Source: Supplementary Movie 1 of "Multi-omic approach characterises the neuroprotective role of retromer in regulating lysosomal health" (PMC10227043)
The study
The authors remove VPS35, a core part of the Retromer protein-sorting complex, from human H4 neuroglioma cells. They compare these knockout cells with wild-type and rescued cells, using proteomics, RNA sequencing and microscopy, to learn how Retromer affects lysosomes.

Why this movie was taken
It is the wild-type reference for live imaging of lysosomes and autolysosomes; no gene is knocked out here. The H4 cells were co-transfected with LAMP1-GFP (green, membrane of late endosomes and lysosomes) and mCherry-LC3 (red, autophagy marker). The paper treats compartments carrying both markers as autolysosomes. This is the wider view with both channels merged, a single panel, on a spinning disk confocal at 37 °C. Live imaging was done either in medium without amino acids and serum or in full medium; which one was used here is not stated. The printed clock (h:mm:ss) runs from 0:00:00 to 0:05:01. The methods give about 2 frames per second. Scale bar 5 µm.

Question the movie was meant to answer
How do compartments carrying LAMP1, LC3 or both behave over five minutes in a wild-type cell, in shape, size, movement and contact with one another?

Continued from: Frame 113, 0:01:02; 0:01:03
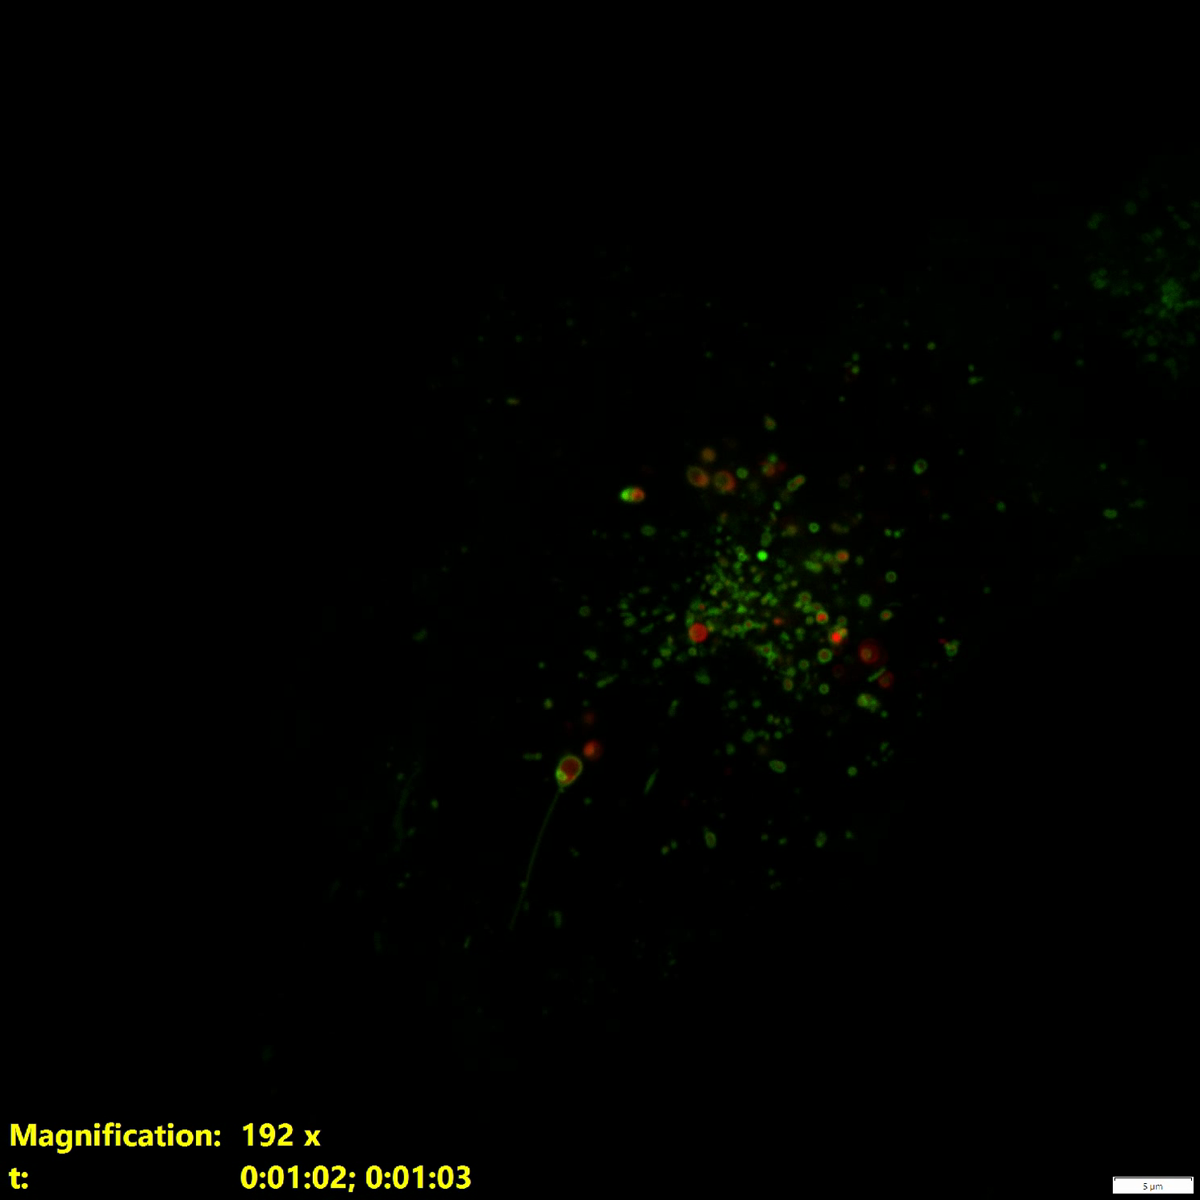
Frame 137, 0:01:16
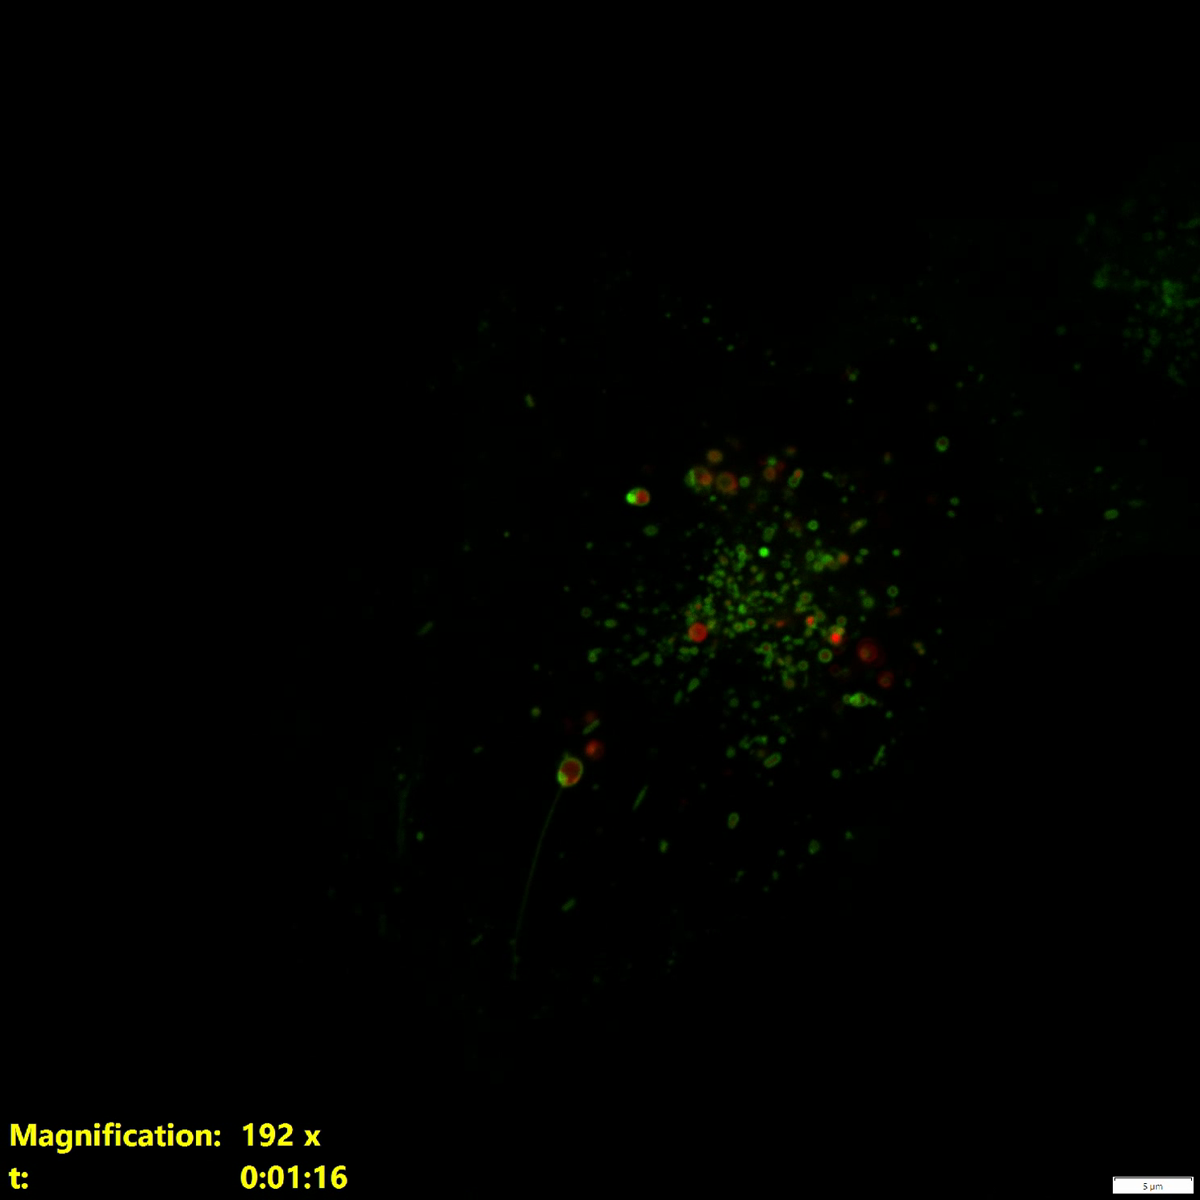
The autolysosome has resumed feeding membrane into its LAMP1 tubule, so the previous halt was another pause. The continuous tubule goes from about 10 to roughly 12 µm in thirteen seconds, with its body still anchored and LC3-filled. Meanwhile a small LAMP1 bead runs outward on or beside it, covering nearly 4 µm between about 1:05 and 1:13, at some 0.5 µm/s, and stops at the tip. By 1:16 two beads lie about 1 µm apart there. A vesicle carried by a kinesin on the same track, or a swelling moving within the tubule, would each do this. The beads therefore reached the tip along the tubule without any visible cut. Motor pulling with intermittent stalls remains the likely cause of growth. Part of the second, fainter tubule persists.

The shuttling autolysosome moves inward by only about 0.4 µm, cap facing outward. A LAMP1 rim now shows around its LC3-filled body, which strengthens the case that the LC3 lies inside a lysosomal compartment.

The LAMP1 rod that lay against an LC3 body is no longer there, and that body looks unchanged, so this was probably brief contact without fusion. Another rod arrives between the LC3 bodies beside the tubulated autolysosome, again without visible merging.

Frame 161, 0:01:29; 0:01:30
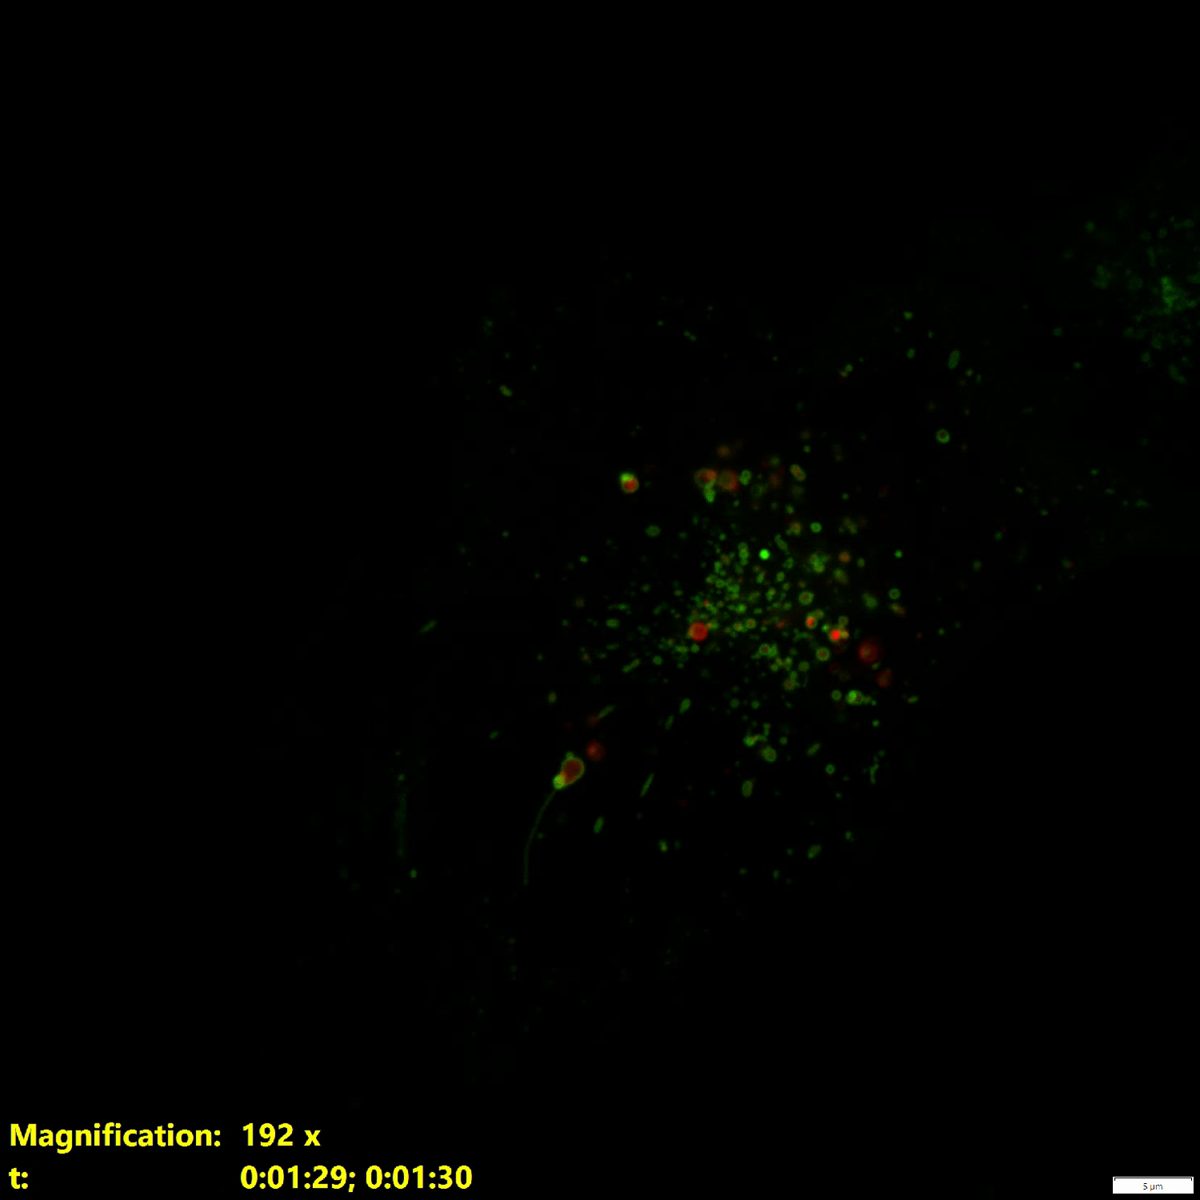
The autolysosome has lost much of its LAMP1 tubule, ending its long run of growth. The tubule bends sharply from about 1:22, with a LAMP1 spot at the elbow, while its end still lies at the LAMP1 beads. That bend could mean lost tension or a sideways pull. Between about 1:26 and 1:28 the end leaves the beads and the tubule recoils at roughly 2 µm/s, from about 11 to 7 µm. A small LAMP1 rod crosses just as the recoiling tubule folds into a V, so collision or brief contact could have bent it further. Release by a motor or anchor, followed by withdrawal under membrane tension, is the simplest cause. A LAMP1-rich bulge forms at the base, probably from returning membrane, while LC3 stays in the anchored body.

The two beads stay where they were before the recoil. They are therefore not debris of this event, which weakens the case for scission, although an unseen cut beside the inner bead is possible.

The shuttling autolysosome moves about 1 µm away from the cluster and its cap swings to one side, again fitting weakly engaged or competing motors. The LAMP1 rod near the tubulated autolysosome moves off toward the cluster without visible merging.

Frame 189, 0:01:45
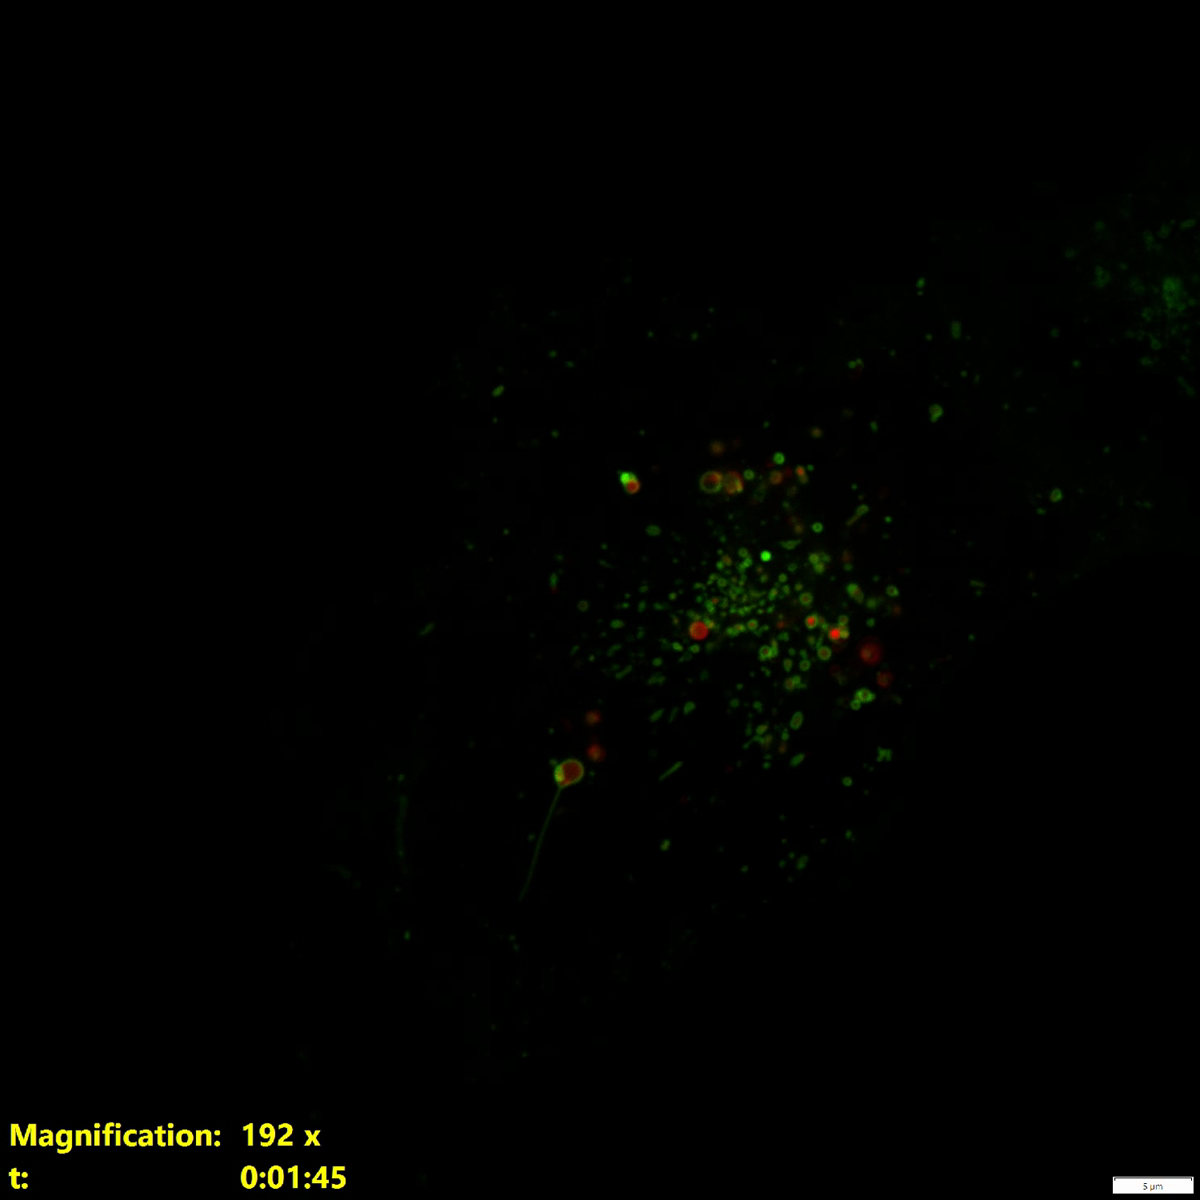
The autolysosome has put its shortened LAMP1 tubule back under tension, so the recoil was not the start of complete retraction. The tubule regains about 1 µm by 1:32, then holds near 8 µm. Its curve persists until about 1:37 and then straightens with little further lengthening, as expected if the tip has re-engaged a motor or anchor.

Meanwhile the LAMP1-rich bulge at the base flattens into the rim and the LC3-filled body becomes rounder. Returned membrane is probably being absorbed into the limiting membrane, though tilting could contribute. The LAMP1 spots beyond the tubule's tip remain where they lay before the recoil, without a visible link. They behave as separate, stationary compartments rather than freshly cut tubule.

The shuttling autolysosome pivots on the spot, its cap turning outward again while still joined to its LC3 body. At the cluster's upper edge, two adjoining LC3 bodies show clearer, separate LAMP1 rims, supporting autolysosomes in contact rather than fused. Small LAMP1 rods keep rearranging around these more static bodies.

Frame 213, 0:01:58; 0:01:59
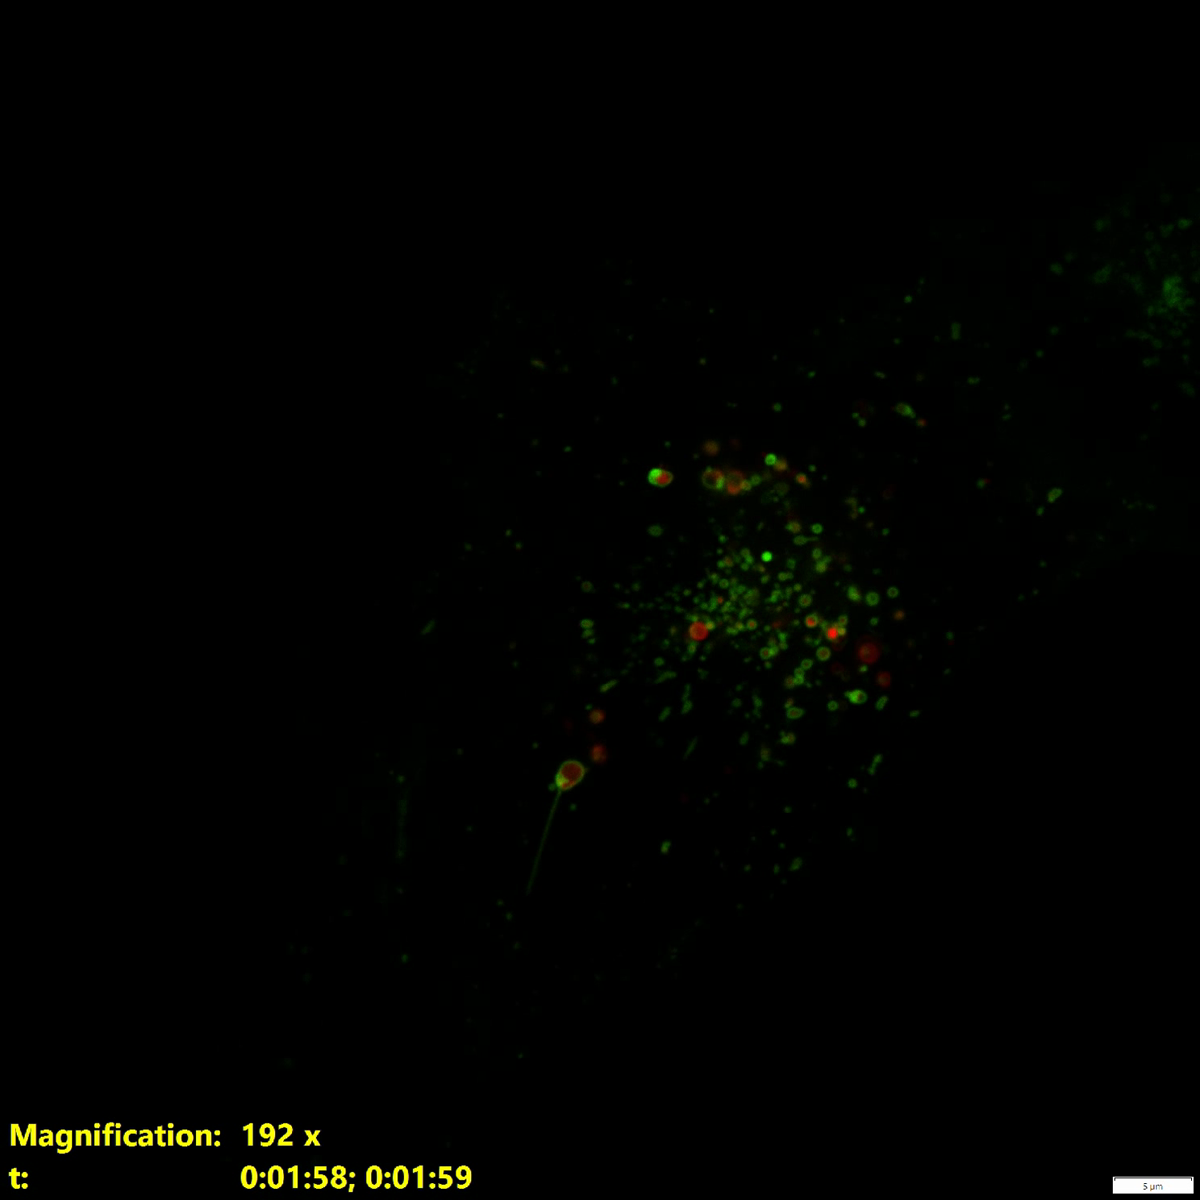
The autolysosome is now holding its shortened LAMP1 tubule near 7 µm, through a brief loss and partial recovery rather than in perfect stasis. The tubule stays about 7.5 µm long until 1:52, pulls back by roughly 1–2 µm by 1:54, then regains part of that. Its faint tip could exaggerate the dip, but slipping and re-engaging motors, opposed by membrane tension, would explain it. From about 1:52 the body draws out toward the tubule again, with LAMP1 concentrated at its base and LC3 still in the lumen. The base is therefore probably under renewed pull, as before the earlier growth. LAMP1 spots near the tip remain unlinked to it, so scission is still unproven.

The shuttling autolysosome first lines up with its cap outward, then after 1:54 runs about 1.6 µm toward the cluster at roughly 0.4 µm/s, LC3-filled body leading. This fits dynein winning after a stalled, pivoting phase. It stops short of the two adjoining autolysosomes, which remain distinct.

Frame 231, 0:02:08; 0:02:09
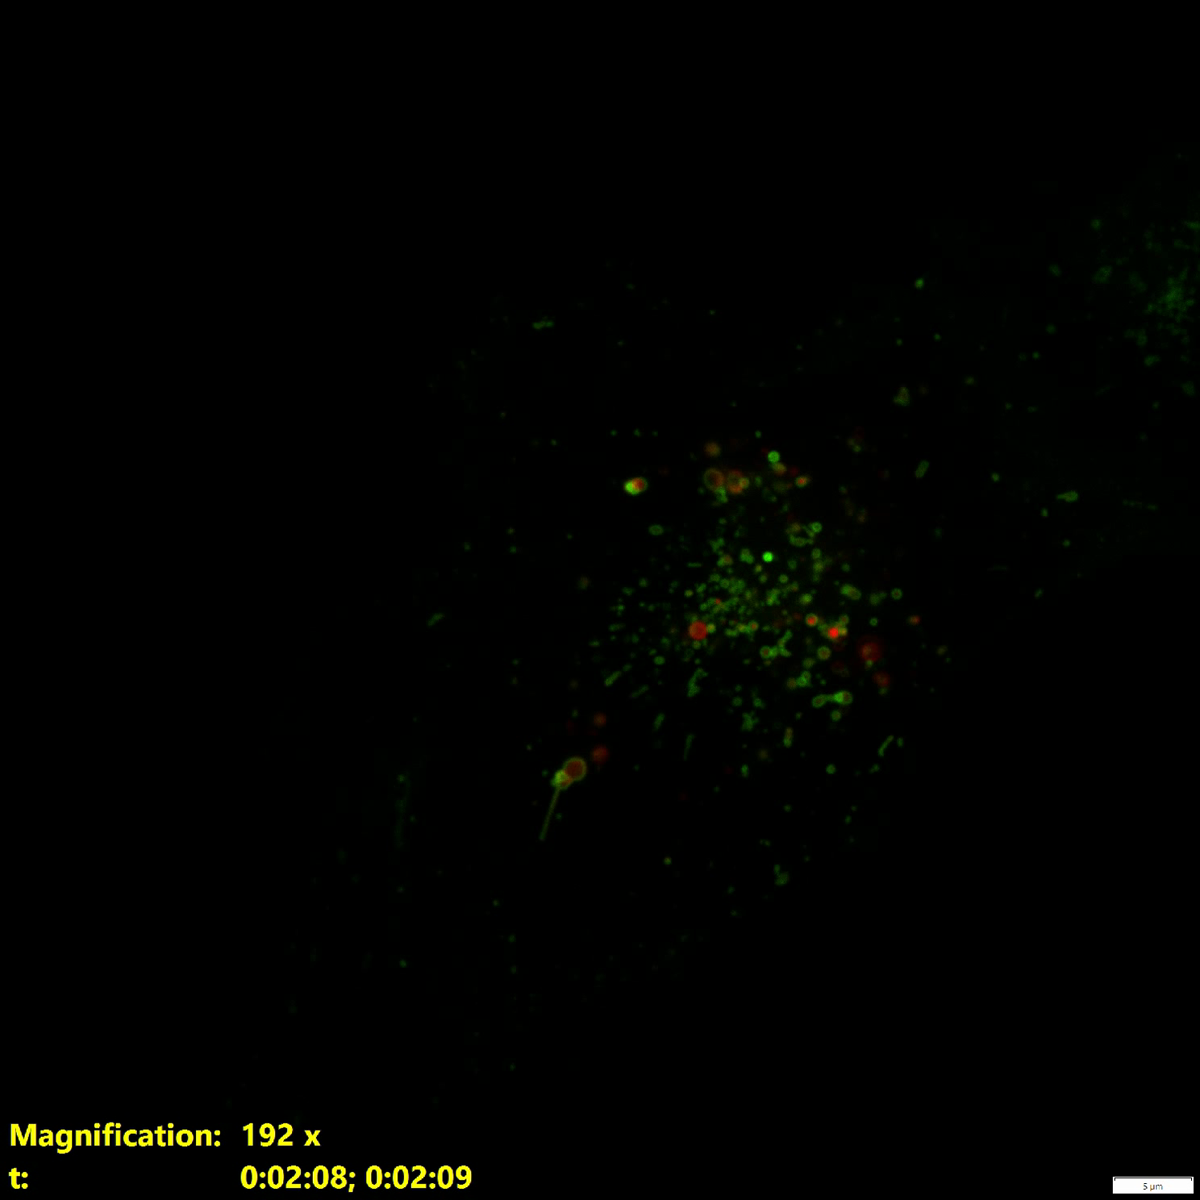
The autolysosome has lost its LAMP1 tubule's outward hold for a second time, and this recoil is sharper. The tubule first regrows to nearly 9 µm by 2:03 and holds that length until 2:07. It then shortens to roughly 3–3.5 µm within the next two seconds, at more than 3 µm/s, leaving a brighter stub. LC3, barely detectable in the long tubule, now shows clearly along this stub, up to about 0.4 of the LAMP1 signal against about 0.05 before. The shortening tubule has probably widened enough for lumenal content to fill it. A LAMP1-rich bulge reappears at the base and the LC3-filled body rounds up, so much of the membrane has probably flowed back. No severed length remains along the former path, which favours motor or anchor release over mid-tubule scission; a cut near the tip is still possible.

The shuttling autolysosome backs outward by just over 1 µm, undoing most of its last run, its cap swinging sideways before facing outward again.

At the cluster's lower edge, an oval LAMP1 ring approaches a second one, which has a short neck pointing toward it. They meet at about 2:05 and form a dumbbell. This is docking or the start of fusion, not division; shared lumen is not resolved.

